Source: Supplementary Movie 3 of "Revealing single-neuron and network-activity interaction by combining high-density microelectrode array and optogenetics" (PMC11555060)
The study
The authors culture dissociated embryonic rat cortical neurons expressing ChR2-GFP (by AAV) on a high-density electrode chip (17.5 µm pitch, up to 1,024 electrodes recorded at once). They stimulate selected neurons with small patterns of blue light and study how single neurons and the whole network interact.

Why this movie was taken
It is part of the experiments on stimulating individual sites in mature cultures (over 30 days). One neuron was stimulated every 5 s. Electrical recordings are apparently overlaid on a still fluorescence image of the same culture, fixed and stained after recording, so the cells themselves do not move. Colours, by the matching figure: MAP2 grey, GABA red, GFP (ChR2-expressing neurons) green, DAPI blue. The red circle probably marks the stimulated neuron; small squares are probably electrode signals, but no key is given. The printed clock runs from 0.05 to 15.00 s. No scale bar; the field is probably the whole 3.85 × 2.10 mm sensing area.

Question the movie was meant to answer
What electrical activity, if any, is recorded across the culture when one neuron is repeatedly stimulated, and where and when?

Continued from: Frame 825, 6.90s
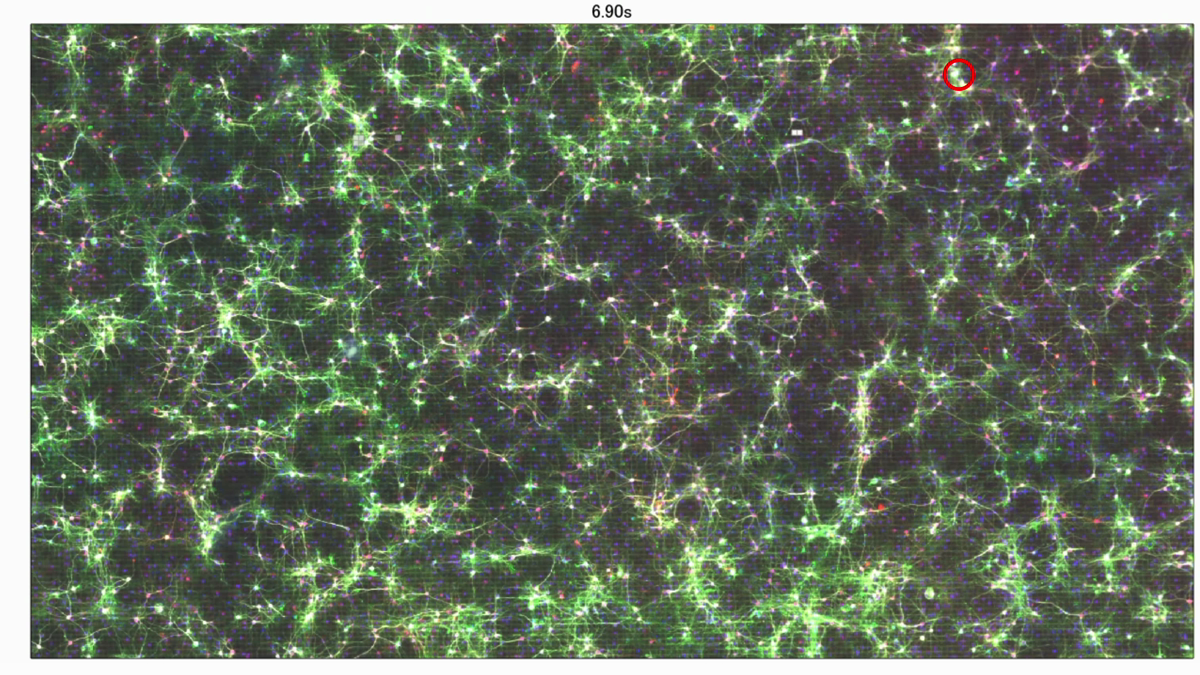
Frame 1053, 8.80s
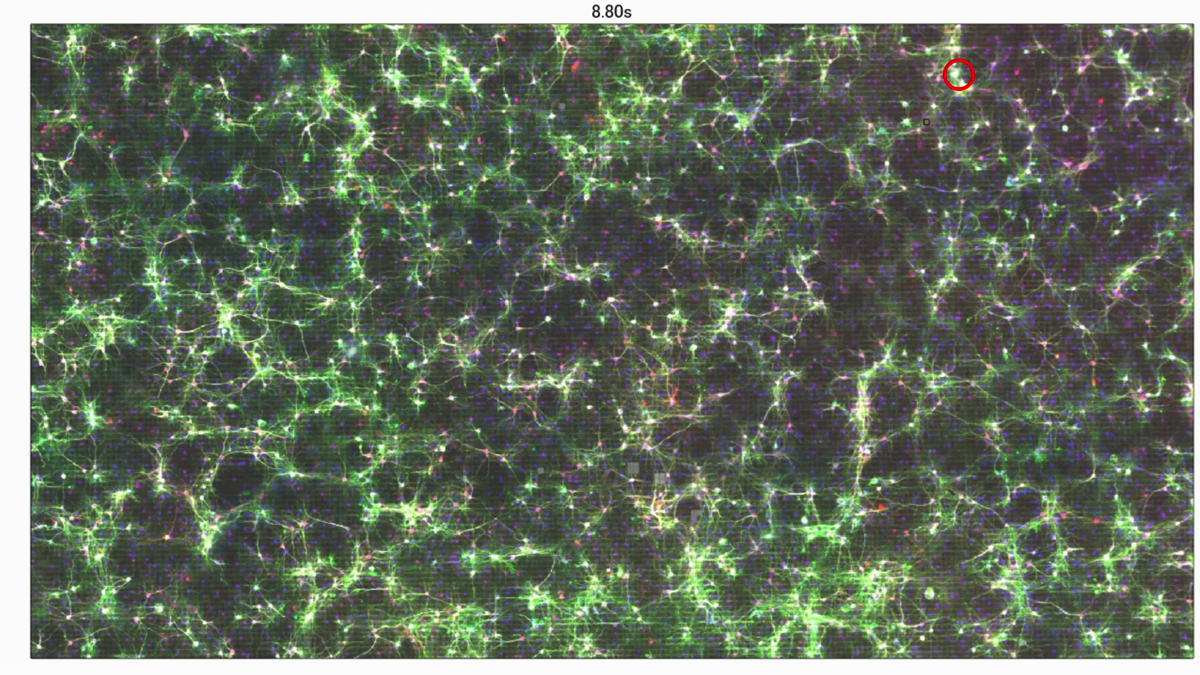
The network fires in local groups that follow the same timetable as 5 s earlier. The central group of 2.75 s returns at 7.75 s with seven of its sites, and the lower-central neurons repeat their whole sequence at 8.50, 8.65 and 8.75 s. In this interval 33 of 65 new firings match a site active exactly 5.00 s before, against at most three for other delays. The same lower-central site again fires twice, at 8.50 and 8.75 s. This precision, hundreds of milliseconds into a sequence, points to an external clock, probably stimulation of other sites, rather than densely connected or intrinsically excitable neurons firing alone.

These groups reach only their neighbourhood and die out, so local activation, even of several sites at once, is usually not enough for a burst. Inhibition, too few excited partners or incomplete recovery could limit them.

The tonic pair of sites keeps firing until 8.15 s, one of them in 34 of 38 steps, and then falls silent. It had not fired this way in the first cycle, so it is probably spontaneous, and about 1.9 s of its firing starts no burst.

A site about 180 µm from the target fires at 8.70 s without effect; the target's own electrodes stay silent.

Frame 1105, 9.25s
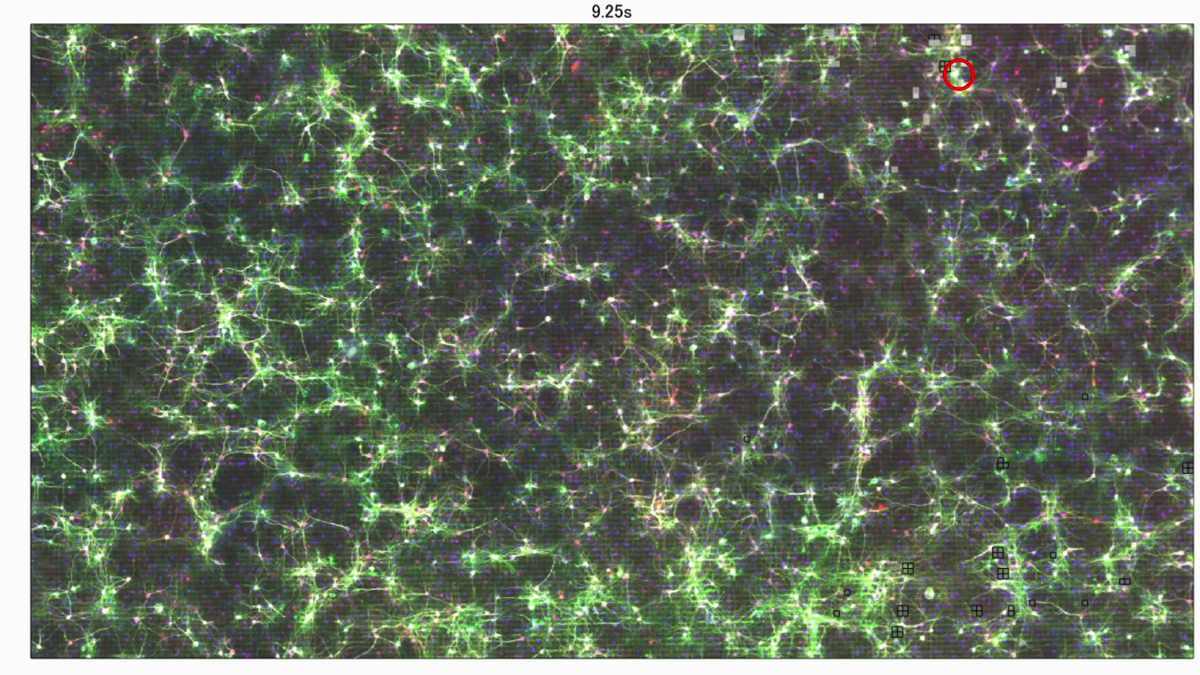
The target region fires again, exactly one stimulus interval after its first response. At 9.10 s the site on the circle's rim is marked, 5.00 s after 4.10 s and with no firing in the second half of the burst or between. At 9.15 s the sites just above and beside the target follow, almost as at 4.15 s. This recurrence strongly supports light-evoked firing.

Ten sites, nearly all near the lower edge about 1.6–1.9 mm away, also fire at 9.10 s, and more join at 9.15 s. They share a step with the rim site, so neither can be said to lead. Some of these neurons had fired together at 1.15 and 6.15 s, so they probably form a local assembly that happened to be active; a long axon from the target is less likely, as they were silent at 4.10 s.

At 9.20 s only the rim site still fires anew. By 9.25 s the lower sites are outlines, while 16 sites, all within about 1.1 mm of the target, are active. The lower activity thus dies out, and excitation builds around the target.

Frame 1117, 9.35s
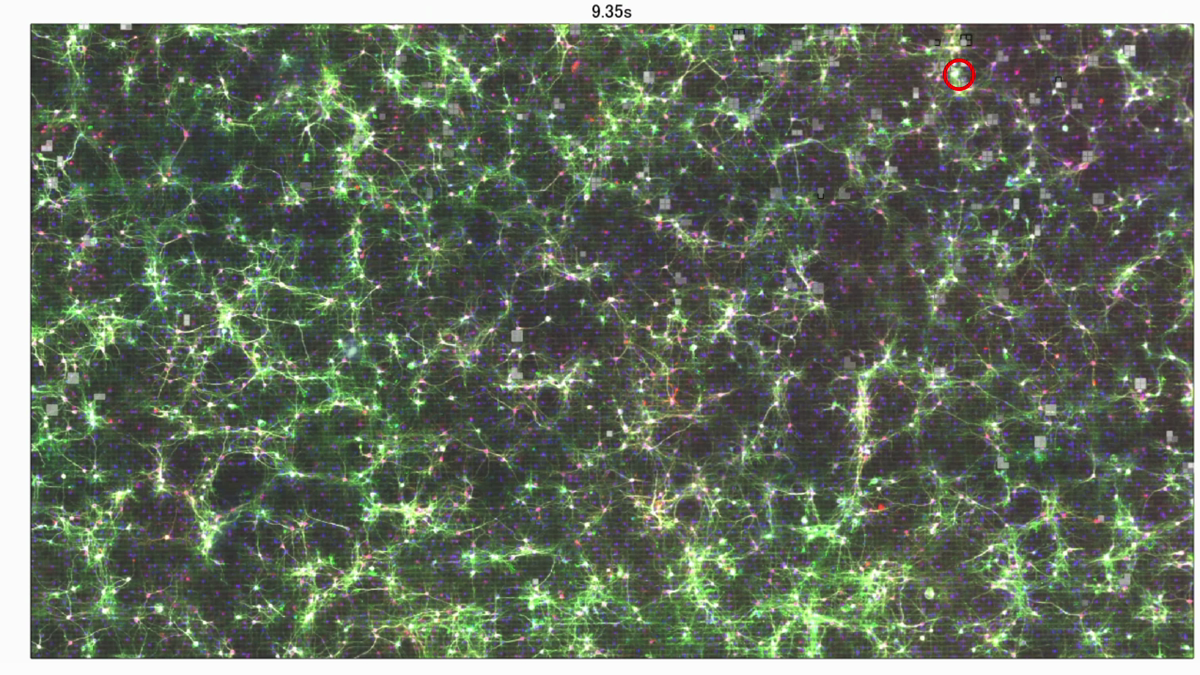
The second burst takes off from the target's region and crosses the culture. At 9.30 s about 75 sites fire, 57 of them newly, mostly in the target's upper quadrant and up to 2.2 mm away. By 9.35 s recruitment has reached the opposite edge, about 3.2 mm from the target. As in the first burst, a delay comes first: roughly 200 ms separates the rim site's first marker from the large jump, and the crossing then takes only about 100 ms. Recurrent excitation probably has to build up locally before it can fire distant neurons.

The rim site is marked afresh in each step from 9.10 to 9.35 s, and the site inside the circle joins at 9.25 s, so the target's neighbourhood fires first and persists through the build-up, as it did 5 s earlier.

Only about three lower-edge sites fire at 9.35 s. Most of the lower neurons active at 9.10–9.15 s stay silent now, as expected if their recent firing has left their synapses depressed or the cells hyperpolarised. Their early activity may therefore have limited the wave there rather than launched it.

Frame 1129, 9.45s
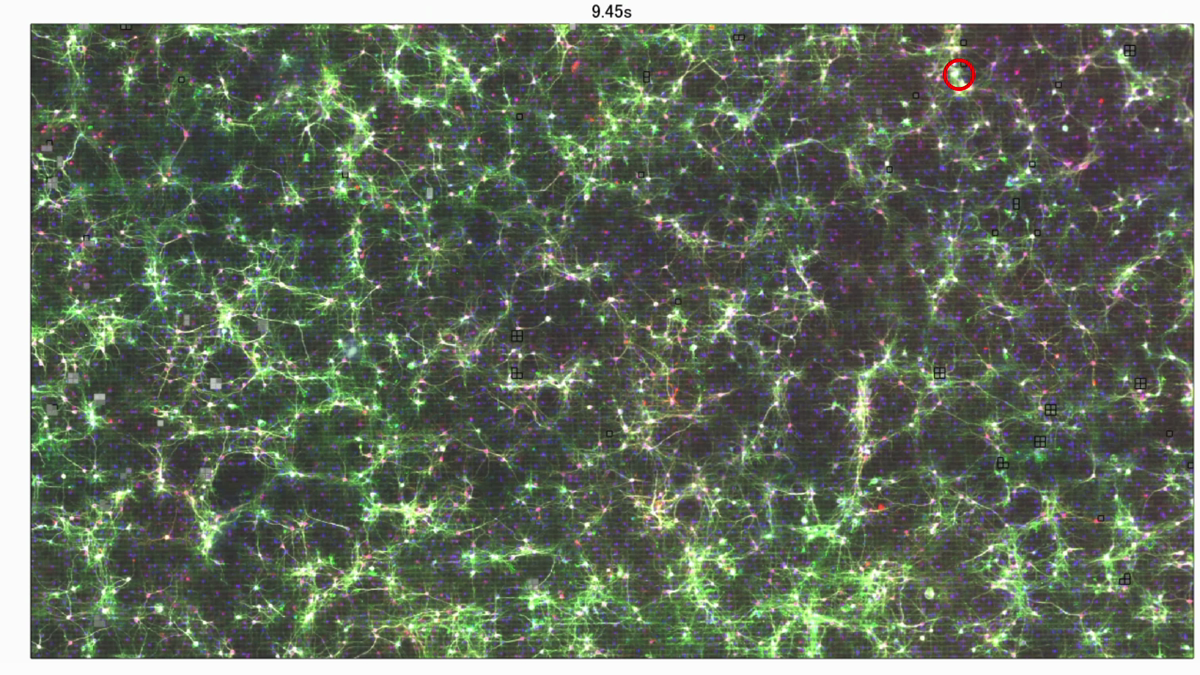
The second burst is running out of neurons as its front reaches the far side. At 9.40 s 23 sites fire, 18 of them more than 2.4 mm from the target, while most of the upper network is already outlines. By 9.45 s only seven sites fire anywhere and the upper outlines have largely gone. Many far sites at 9.40 s had already fired in the previous step, so the front is being prolonged more than extended.

This wave involves about 120 sites, against about 200 in the first burst, and leaves the far lower quadrant and the lower edge almost untouched, exactly where the first burst surged again. Other mature cortical cultures respond most strongly when stimulated less than once in 10 s, implying seconds of reduced excitability after a burst (PMC4505148). Five seconds may therefore be too short for vesicle pools to refill here, and the lower neurons' firing at 9.10–9.15 s may have depressed that region further. The cause is not measured.

The rim site last fires at 9.35 s and the site inside the circle at 9.30 s; the latter is an outline at 9.40 s. The target's neighbourhood again falls silent while distant neurons still fire.

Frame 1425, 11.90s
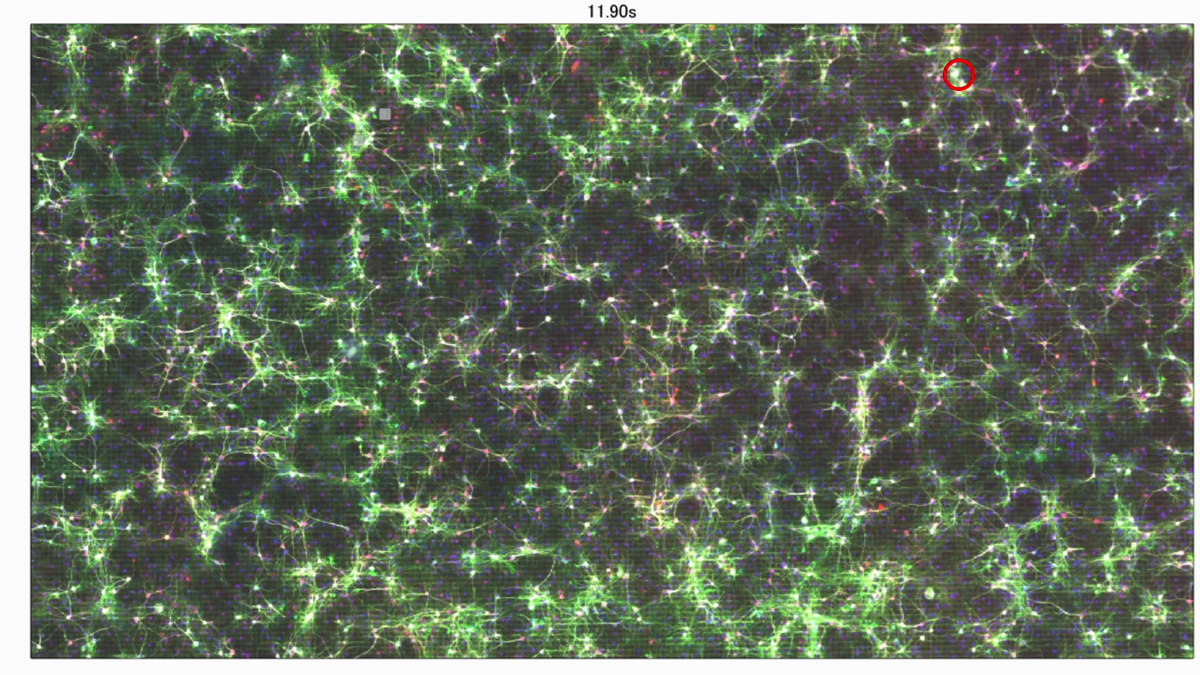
The second burst ends without a second surge, and the network returns to timed local firing. Only two sites fire at 9.50 s and two at 9.55 s, and every marker has gone by 9.70 s. The burst thus lasted about 350 ms from the rim site's marker at 9.10 s. The late firing that filled the lower half in the first burst does not occur.

Between 9.60 and 11.90 s, half of the new firings, 24 of 48, fall at a site that fired exactly 5.00 s before, against at most three for other delays. At 10.40 s five upper-central sites fire that were also active at 0.40 and 5.40 s, and lower groups return at 11.10–11.15 s. These neurons therefore keep their timing after two bursts of different extent, which favours an external drive over a sequence set by the burst.

At 11.90 s a bright patch and fainter neighbours mark the upper-left cluster, about 1.9 mm from the target. Neurons there also fired at 1.90 and 6.90 s, so this too is probably timed. No wave follows any of these groups.

The electrodes touching the target are silent.

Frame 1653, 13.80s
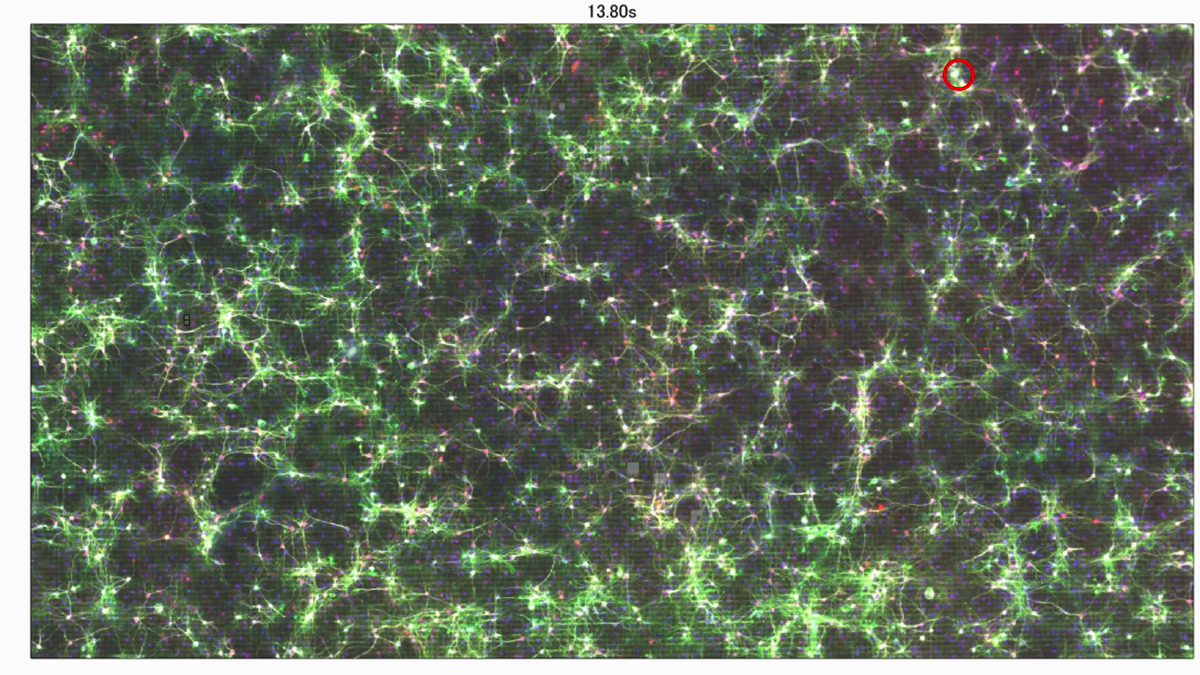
The network's local firing follows the 5 s timetable for a third time. The central group fires at 12.75 s as at 2.75 and 7.75 s, sharing seven sites each time. The far-side sites of 3.15 s return at 13.15 s, and the lower-central neurons repeat their steps at 13.50, 13.65 and 13.75 s. One site again fires at both 13.50 and 13.75 s. In this interval 32 of 52 new firings match the same site 5.00 s earlier, against at most three for other delays.

The grouped firings keep to the 125 ms rhythm seen from the start. The simplest explanation is that light visits different places every 125 ms and each once per 5 s, so these groups would be local responses to other stimuli. That is inferred, since no light is shown. A sequence released by each burst is less likely, because the same groups fired in the first cycle with no burst in view and kept their timing after bursts of different extent. An identical electrical artefact is also unlikely to spread over several hundred micrometres of separate neurons.

No group starts a wave, and the target's electrodes remain silent. A burst near 14.15 s would extend the pattern.

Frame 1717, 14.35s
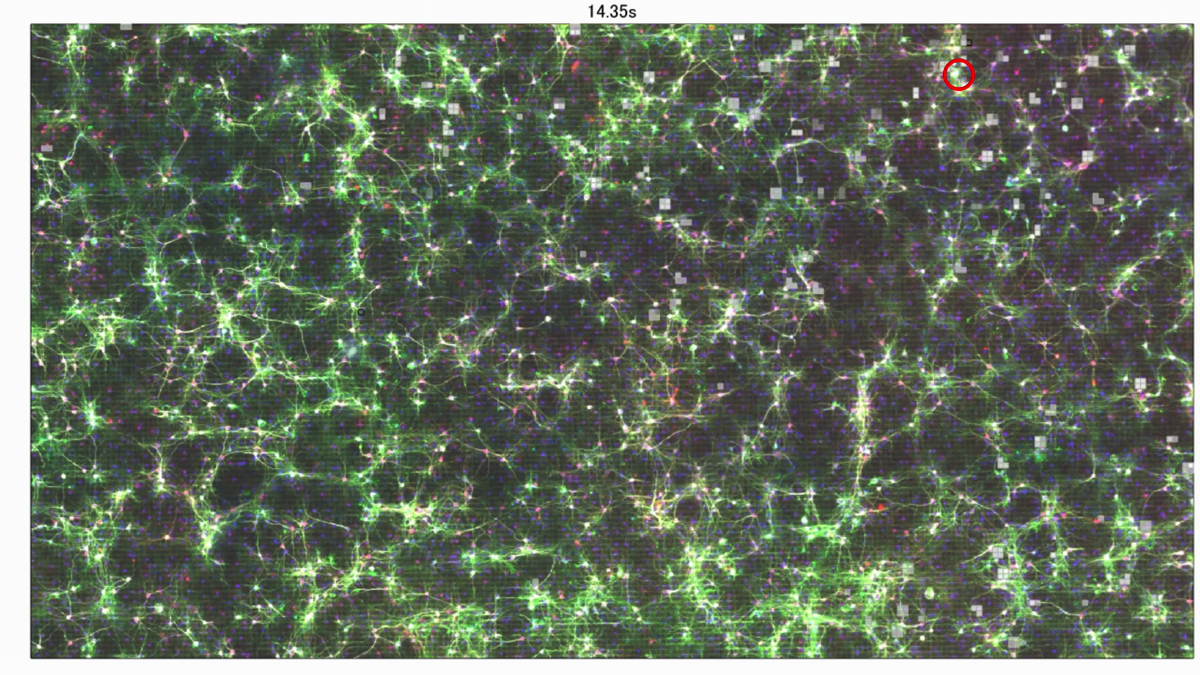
The network launches its third burst, again from the target. At 14.10 s the site on the circle's rim is marked, 5.00 s after its last start, with only two other sites, 0.4 and 0.9 mm away. At 14.15 s neurons just above and beside the target join in nearly the pattern of 4.15 and 9.15 s, without the lower group that fired at 9.10 s. The rim site leads in all three cycles and was silent between bursts, so light-evoked firing at the target is the likeliest trigger and the lower group was not required.

The local response then stalls: four sites fire at 14.20 s and four at 14.25 s, when most first responders are outlines. At 14.30 s more than 50 sites fire, and at 14.35 s over 90, nearly 3 mm away and down to the lower edge. All three bursts show such a hold, about 150 ms from rim marker to large recruitment in the first and 200 ms in the second and third. The evoked neurons probably seed subthreshold excitation that takes a variable time to become self-sustaining.

The rim site fires again at 14.20 and 14.30–14.35 s, and the inner site at 14.30 s, as the burst takes off.

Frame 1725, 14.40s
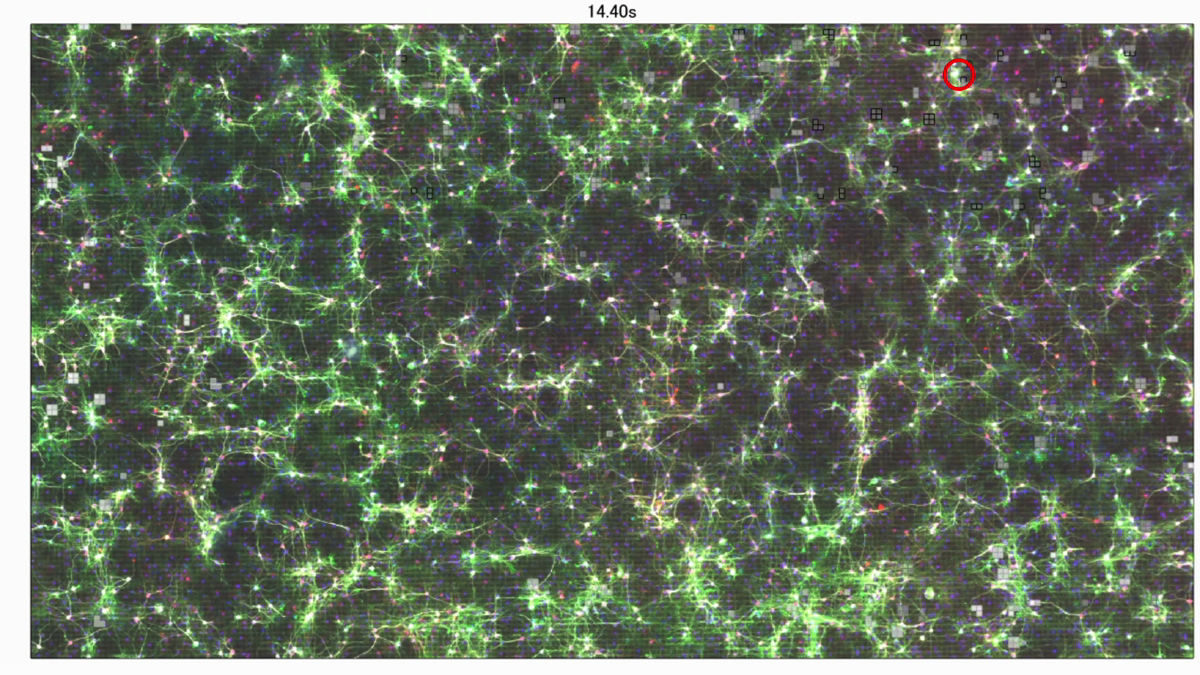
The third burst has crossed to the far side of the culture while its starting region falls quiet. At 14.40 s 42 sites fire, half of them newly recruited. Nineteen lie more than 2.4 mm from the target, mostly along the far edge, and 18 lie in the lower quarter of the culture; only one is in the target's upper quadrant. Excitation is therefore still moving outward, probably by synaptic relay, and the neurons behind it are briefly unable or unlikely to fire again.

Most of the crossing took about 100 ms, from 14.30 to 14.40 s, after the slow start. The fast phase thus resembles the earlier bursts even though the delay before it can differ.

The rim site dims after its last firing at 14.35 s. The site inside the circle is an outline, having fired at 14.30 s, after the 14.15 s responders, as a recruited neuron would. Firing at the rim therefore both precedes the burst and takes part in it, whereas this inner site only takes part.

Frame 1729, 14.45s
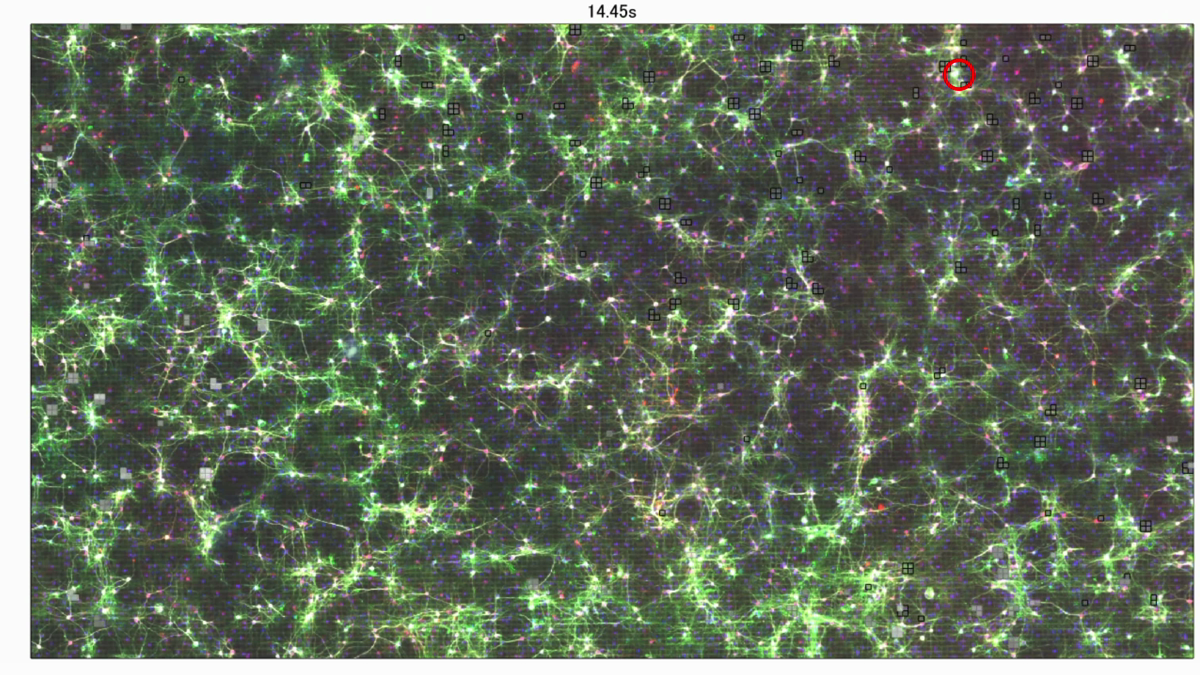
The third burst is dying out across most of the culture. At 14.45 s only 12 sites fire, none in the target's upper quadrant, and the sites that were dim there are now outlines. Most neurons near the target fired briefly by about 14.35 s and then stayed quiet. A repeated network-wide shutdown fits after-hyperpolarisation, vesicle depletion or recruited inhibition, which these signals cannot separate.

Four sites are new, all in the far half and partly inward of the already-active far edge. Excitation again reaches some nearer neurons late, probably through longer synaptic routes. Unlike the first burst at this phase, when 55 sites fired, the far lower quadrant is not crowded, which resembles the second burst. Weaker recruitment there may reflect incomplete recovery in five seconds.

The sites at and inside the circle are outlines, which dates their last firing to about 14.35 s. The rim's outline is thus the end of firing that began at 14.10 s, not evidence that the target was only recruited.

